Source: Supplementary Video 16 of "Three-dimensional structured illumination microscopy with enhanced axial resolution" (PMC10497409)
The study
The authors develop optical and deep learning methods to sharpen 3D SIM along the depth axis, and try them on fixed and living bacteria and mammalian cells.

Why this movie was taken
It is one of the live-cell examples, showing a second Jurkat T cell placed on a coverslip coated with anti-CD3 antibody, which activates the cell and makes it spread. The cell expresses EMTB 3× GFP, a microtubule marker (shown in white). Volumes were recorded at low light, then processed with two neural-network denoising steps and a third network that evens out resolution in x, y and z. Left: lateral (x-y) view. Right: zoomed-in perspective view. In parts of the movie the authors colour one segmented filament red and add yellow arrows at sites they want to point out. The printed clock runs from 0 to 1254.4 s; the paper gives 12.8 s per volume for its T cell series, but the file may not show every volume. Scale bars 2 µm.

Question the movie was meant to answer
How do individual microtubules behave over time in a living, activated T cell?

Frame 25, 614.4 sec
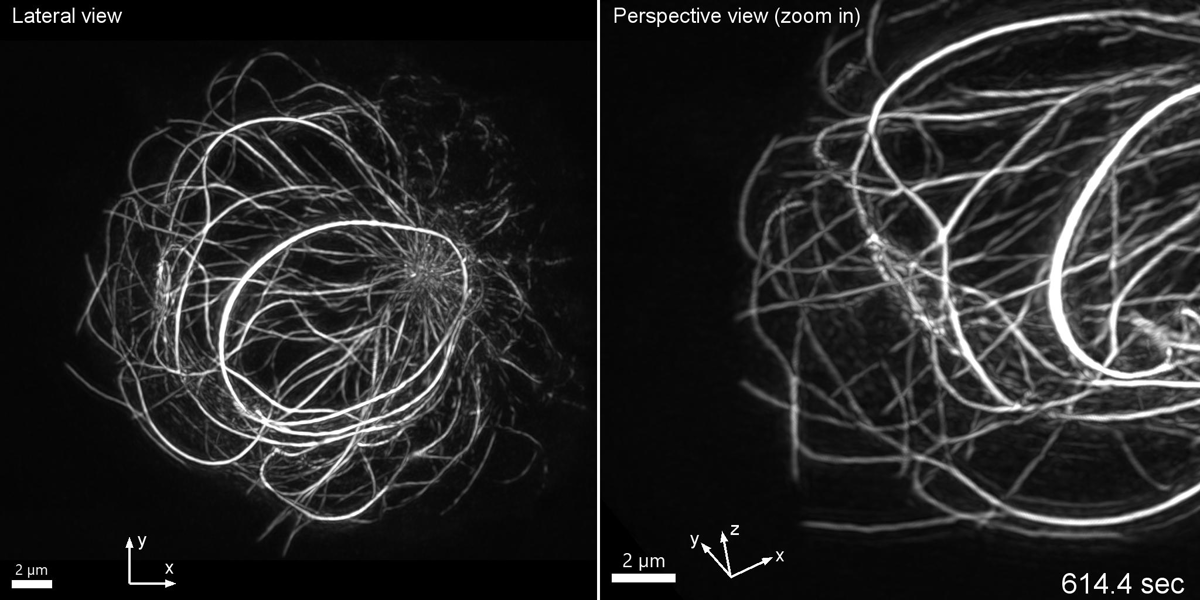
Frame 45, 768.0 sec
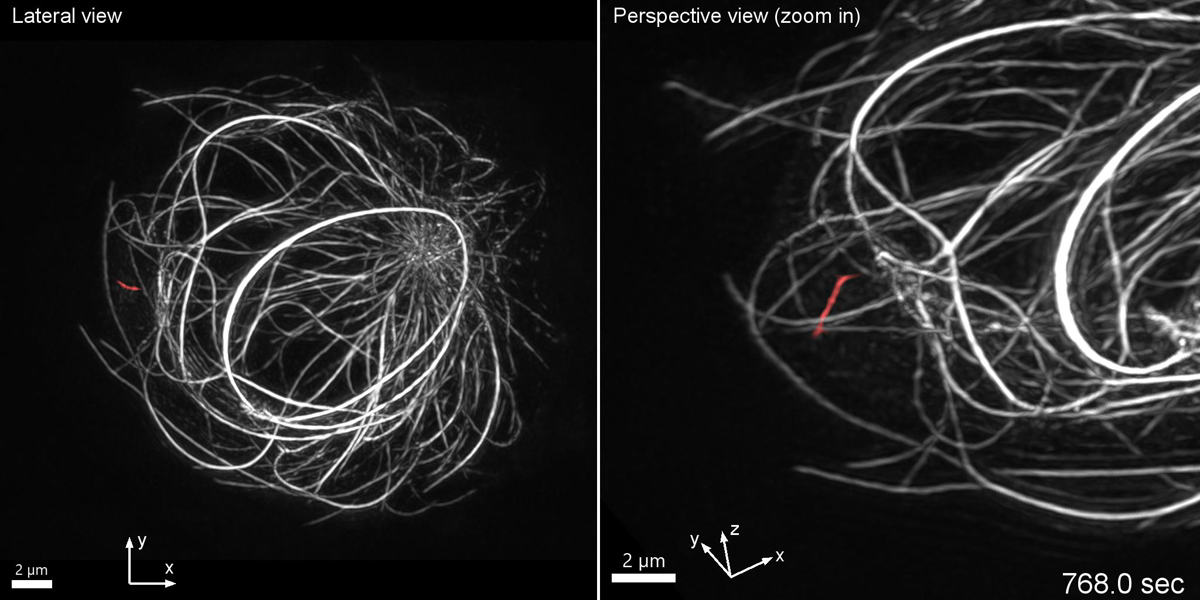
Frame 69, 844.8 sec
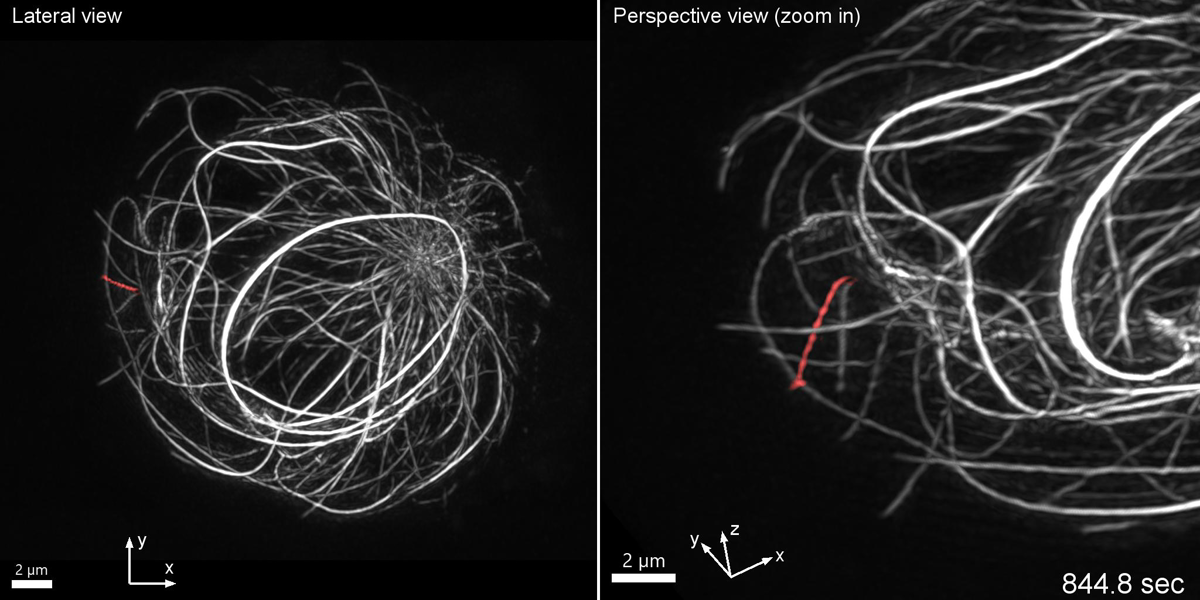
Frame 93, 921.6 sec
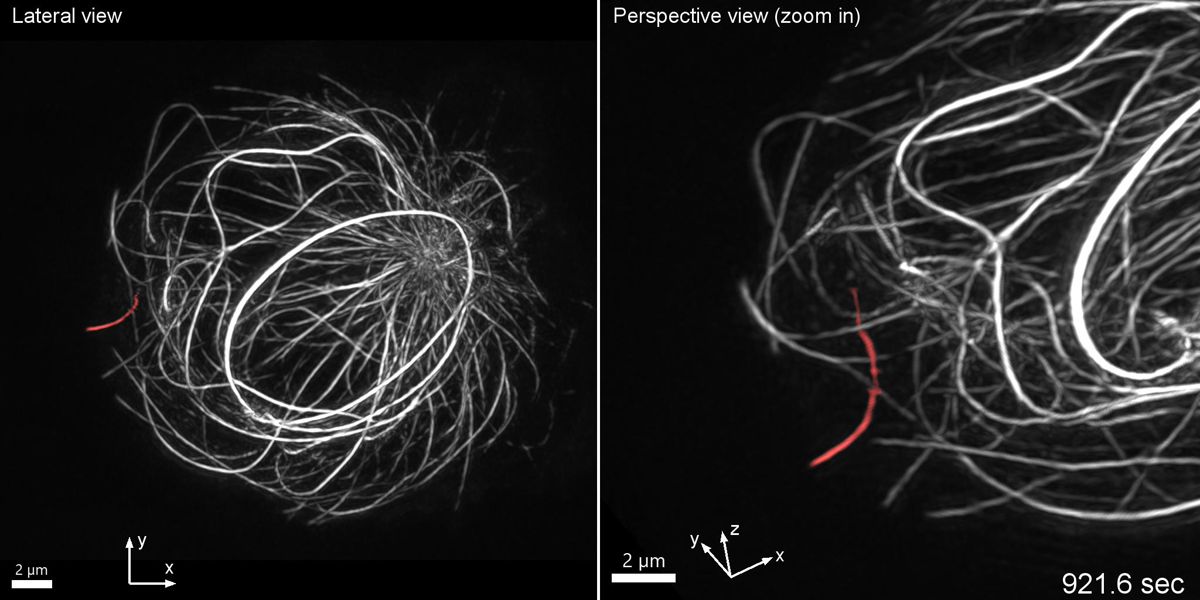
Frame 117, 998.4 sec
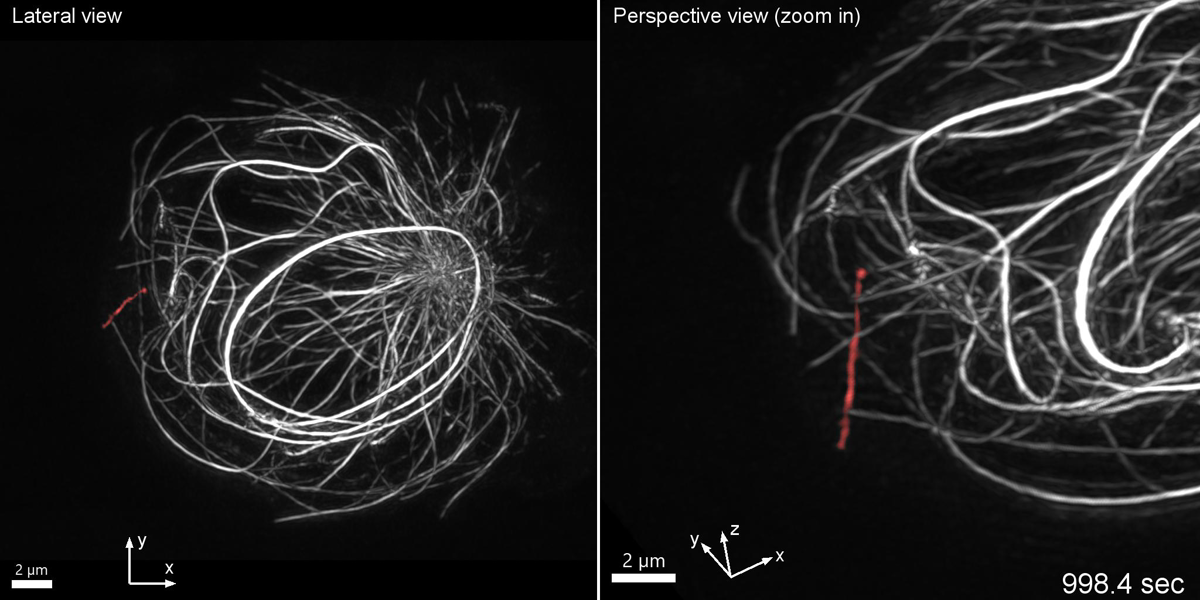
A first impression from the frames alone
A sharp three-way bundle vertex migrates along its stem yet keeps a similar shape for about 13 minutes. Seen: the inward filament touches the loop at 460.8 s. By 486.4 s there is a true vertex, which persists to 1254.4 s. It moves toward its stem, quickly at first and then slowly. By eye, the projected angle between the two upper arms stays roughly 85-105 degrees, while the loop itself changes from an arch to a narrow limb. The stem looks about as bright as, or brighter than, either arm. Established: microtubules are very stiff, so turning tens of degrees within about half a micrometre costs a lot of energy. Inference: the vertex may be a zipper fork, with both arms merging into the stem and the opening angle set by tension, bending and crosslinker adhesion. Slow unzipping would then explain its migration. Alternatively, filament ends may abut there, so that nothing bends sharply. A nearly constant opening angle during migration would suggest a force balance and a way to read tension inside a living cell. Its formation by lateral contact argues against branching nucleation as the origin.

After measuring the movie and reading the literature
Old microtubule fork opens into a sharp Y
In one spreading T cell, two microtubule bundles that already met at a narrow fork opened into a sharp Y junction within about two minutes, and the Y then moved about 4 micrometres while its arms widened instead of holding a fixed angle.

First, what could not be tested. This is one junction in one cell, seen only as processed projections. Whether filaments pass through, end or are crosslinked at the vertex, whether anything is under tension, and whether the fork unzips or the limb slides are all untested. One key test came out against the zipper idea: in the middle of the movie the stem is barely brighter than the loop arm alone, 1.03-1.16 times in 10 of 10 volumes, and about half the sum of both arms in both views.

The Y junction itself is real. It is present in both views in every sampled volume from 486 s to the end, and its two projected positions move coherently. Because the file repeats 12 volumes eight times, the persistence rests on 31 volumes. The vertex moves about 4.1 um, at 0.75 um/min for two minutes and then at about 0.23 um/min.

Two parts of the first description fail. The junction does not start with a touch at 460.8 s: an inner filament lies beside the limb from the start (by eye) and from 282 s an acute fork can be traced. Nor is the angle constant. It goes from 9-26 degrees to 67 at 486 s and to 74-81 late in the lateral view, and from about 67-95 to 105-113 degrees in the perspective view. It therefore cannot be used as a steady tension gauge.

Before the fork opens, the stem is brighter than the loop arm in 6 of 6 volumes and near the sum of the arms, as two joined bundles should be. That support is limited: the stem is clipped, and the arm is much brighter 1.6 um away from the fork than beside it. Late in the movie the stem is again about 1.4 times the arm, in 3 of 3 volumes.

My reading, at about 0.45, is a pre-existing fork opened by a sideways pull. A single bundle kinked by an attached arm is a strong rival at about 0.32, and may be the later stage of the same event.

A lasting three-way join is also present in the one other cell shown, with different, varying angles. The paper shows this Y unmarked in Supplementary Fig. 20 and does not discuss it; it reports merging, parting and buckling. Axon zippers are the nearest opened precedent, followed by in vitro snapping and yeast pivoting. What remains new is a single measured example in an interphase T cell, worth following in the original volumes.

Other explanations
1) Point attachment (about 0.32): A and S are one bundle, kinked where B ends or is crosslinked. For: S/A 1.03-1.16 in 10 of 10 mid volumes, S/(A+B) about 0.5 in both views. Against: brighter stem early (6 of 6) and late (3 of 3). It could follow a splaying stage.
2) Constant-angle zipper balanced by tension and adhesion (about 0.06). Against: angle goes from 9 to 74-81 deg; mid-movie stem is not the sum.
3) Overlap at different depths (about 0.08). Against: coherent in two views and no X-shaped continuation in the middle period. Not excluded outright: 3D directions were too uncertain, and late frames do contain crossing filaments at the vertex.
4) Processing artefact (about 0.05): a 4 um coherent path is too large, but bend sharpness below about 0.25 um and brightness ratios may be altered by the networks and clipping.
5) Branching nucleation (about 0.02): B is already long beside the limb from frame 1 (eye). Remainder: unlisted causes.

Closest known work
Nearest opened: PMC5478281. Axon shafts zip and unzip with a moving Y vertex; angle set by tension against adhesion (mean 51 deg, quartiles 34-60; 17 zippers). Same: geometry, moving vertex, force-balance idea. Differs: axons; tension measured; equilibrium angles selected.
PMC13308056 (passages opened): microtubules or bundles meet at an angle and snap parallel in vitro. Differs: closing, purified.
PMC6533735 (passages opened): yeast microtubules meet obliquely and rotate to antiparallel. Differs: pivoting within seconds, aligning not opening.
PMC10497409 (source, opened): merging, parting and buckling at a contact in the same cell type.
PMC12136475 and PMC3578873 (search abstracts only): crack zipping in active networks; MAP65 bundling in vitro.
Left as new: one measured example, in an interphase T cell, of an acute microtubule fork opening to a travelling kinked Y with angle and brightness followed for about 16 min. No opened paper shows this, but only titles and abstracts of open papers were searched.

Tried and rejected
3D angles from the axes glyph: glyph only roughly orthonormal (singular values 61, 50), gave impossible stem directions in frames 23-125; only rough 3D A-B kept. Ring bounding box as motion reference: only its top edge usable. Early perspective fork seeds may be confused by a horizontal crossing filament, so early values rest on lateral tracing with overlay. Other cell's brightness: two arms clipped (peaks 254-255), stem not the sum (0.22-0.49), not used as support. Check made after the first submission: brightness along the limb in 0.4 um bins, with resampling and clipping fractions; it confirmed early and mid S/A but showed A dimming next to the early fork, and lowered my confidence. Literature searches for microtubule zippering in interphase animal cells, plant zippering and junction kinks found no direct match.

